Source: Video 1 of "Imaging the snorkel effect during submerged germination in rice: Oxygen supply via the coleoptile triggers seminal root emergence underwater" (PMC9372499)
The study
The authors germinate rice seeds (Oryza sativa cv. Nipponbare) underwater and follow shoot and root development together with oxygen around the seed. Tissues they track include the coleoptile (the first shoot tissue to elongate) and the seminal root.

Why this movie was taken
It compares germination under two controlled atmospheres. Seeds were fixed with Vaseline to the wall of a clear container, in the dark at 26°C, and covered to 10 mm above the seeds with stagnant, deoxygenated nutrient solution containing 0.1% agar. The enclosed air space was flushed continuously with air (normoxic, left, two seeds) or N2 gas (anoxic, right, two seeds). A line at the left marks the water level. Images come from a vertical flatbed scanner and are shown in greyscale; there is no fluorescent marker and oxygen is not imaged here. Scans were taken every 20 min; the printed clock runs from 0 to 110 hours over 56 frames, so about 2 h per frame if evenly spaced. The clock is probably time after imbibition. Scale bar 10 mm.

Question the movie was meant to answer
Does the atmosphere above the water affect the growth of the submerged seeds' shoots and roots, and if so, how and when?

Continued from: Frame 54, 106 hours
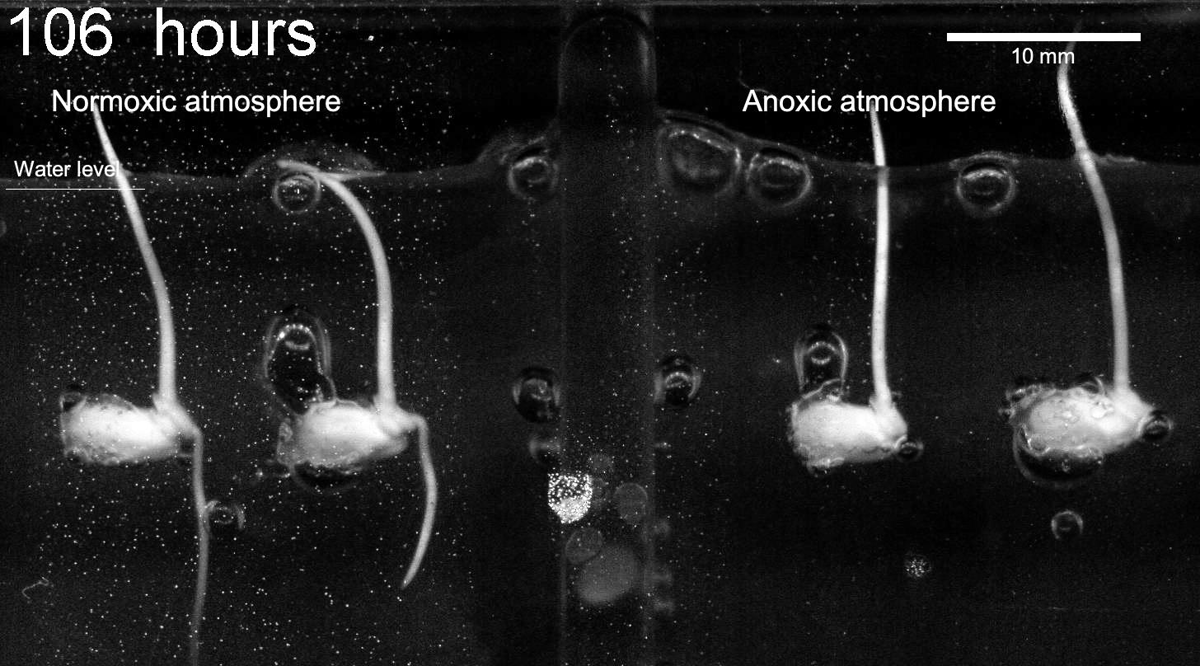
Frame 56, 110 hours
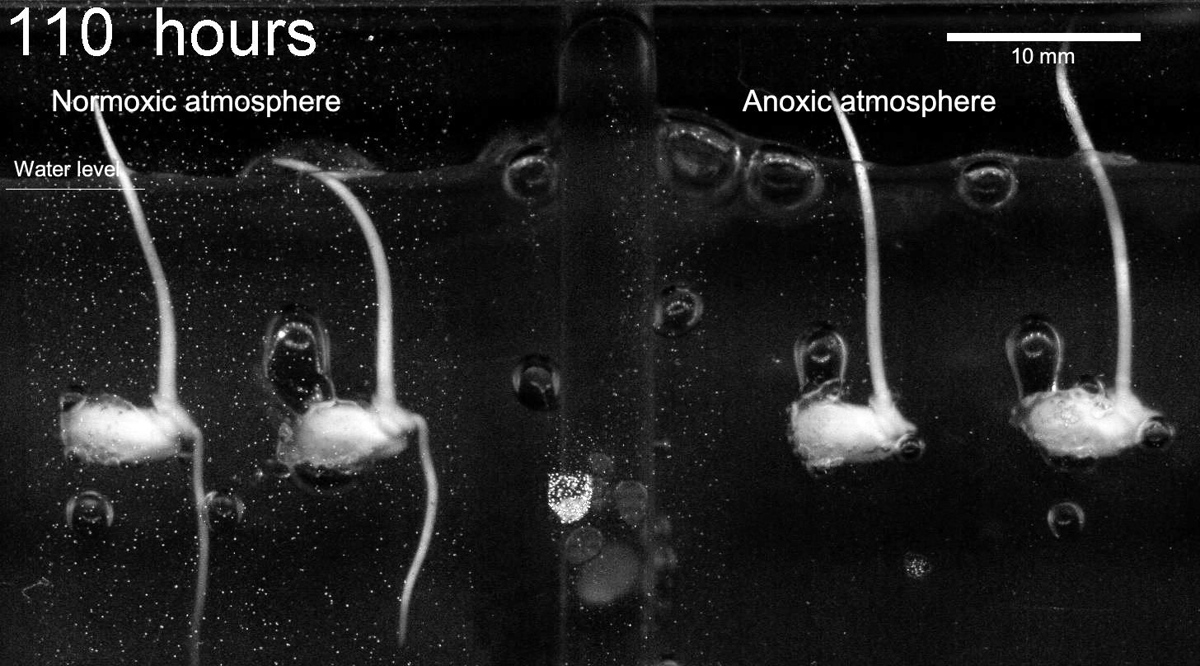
Under air the seedlings keep building long roots, while the N2 embryos only now begin to push out a short point. The second normoxic root extends about 2.7-2.9 mm in 4 hours, near 0.7 mm per hour and slightly faster than before, and its tip turns closer to vertical, probably by gravitropism. Sustained growth this far below the surface fits oxygen reaching the embryo and root through internal gas spaces. Both normoxic coleoptiles barely lengthen, consistent with the end of the submergence response.

The shorter N2 coleoptile gains roughly 1 mm and starts to lean, so fermentation probably still pays for some elongation. Its embryo's root end, unchanged until 106 hours, projects as a blunt point about 0.5 mm long by 110 hours, above a bubble that has not moved. The taller N2 grain's embryo end also tapers to a point. Both resemble the normoxic embryos just before their roots appeared, so they may be a coleorhiza, the sheath that limits root emergence in rice (PMC4981591), or a root tip inside it. They come about 12-14 and 24-26 hours after emergence into gas, far later than under air, and neither has become an elongated root.

The N2 embryos are thus delayed rather than clearly arrested. Slow fermentative growth or a trace of oxygen in the chamber could explain the points. In the authors' companion movie, seedlings held under N2 and switched to air at 93 hours show roots about 7-11 hours later, so such embryos stay able to root. With two seeds per chamber, oxygen entry through the emerged shoot remains the best explanation for the fast, sustained root growth under air.

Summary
A submerged rice embryo grows mainly shoot at first, a strategy that in other work runs on starch-derived sugar and ethanol fermentation. All four grains took up water, and their embryos began to bulge between about 14 and 24 hours, one N2 embryo first. By 42 hours each had a slender coleoptile, probably lengthening by turgor-driven cell elongation. Growth sped up after about 48 hours, with overlapping rates in the two chambers and no clear roots.

The leading coleoptile under air met the surface at 74-76 hours; its embryo drew out into a point by 80 hours and showed a seminal root by about 82. The second emerged at 82-84 hours, with a point by 88 hours that was clearly a root by 90-92. Both roots grew downward while both coleoptiles slowed. Oxygen entering the shoot probably travelled through internal gas spaces to the embryo, restoring the respiration that root growth needs.

The N2 coleoptiles reached the gas at 84-86 and about 96 hours and kept lengthening. Neither grain had an elongated root by 110 hours, but both embryos were then pushing out a short point, about 0.5 mm long where best seen, that may be a coleorhiza or the start of a root.

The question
Yes, the atmosphere affects growth, most clearly in the roots after the shoot emerges. At 42 and 70 hours all shoots elongate without clear roots; the faster normoxic growth around 70 hours lies close to the spread among N2 seeds in the companion movie. At 96 and 110 hours both normoxic seedlings have long roots and slowed coleoptiles, while the N2 seedlings have emerged coleoptiles and at most a short point at the embryo end. Reaching gas is therefore not enough for prompt root growth; oxygen is apparently required.

The authors' companion movies support a snorkel. Oxygen imaging from 80 hours shows near-zero oxygen in most of the solution, then oxygen around the coleoptile and embryo within a few hours of the tip reaching air, though readings directly on the tissue are unreliable. Seedlings moved from N2 to air at 93 hours rooted about 7-11 hours later, while those kept under N2 had no elongated root by 110 hours. Few seeds, bubbles at the N2 embryo ends and the end of recording at 110 hours limit certainty: the movie shows a strong delay under N2, not a permanent block.

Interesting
First, coleoptiles slowed after entering air, while the N2 shoots kept elongating after entering N2, although the taller one later slowed. Ethylene could escape from either emerged shoot, so oxygen itself may end the submergence programme. Confidence is moderate, since seedling age and reserves also differ. Measuring coleoptile lengths through a gas switch, with ethylene added or its perception blocked, would test this.

Second, each normoxic root appeared within about 8 hours of emergence, despite emerging at different times, and the air switch in the companion movie gave a similar delay. The embryo may hold a root primordium ready, needing only time to restore oxygen, ATP and cell growth. Confidence is moderate. Oxygen microsensors and cell-cycle reporters, with some shoot tips sealed at emergence, would test it.

Third, the N2 embryos began to project at the root end only at about 104-110 hours. Slow fermentative swelling of the coleorhiza or traces of oxygen could produce this. Confidence in the projection is fairly high, but in its identity low. A longer recording, sections of the embryo end, and an oxygen sensor in the N2 gas would decide.

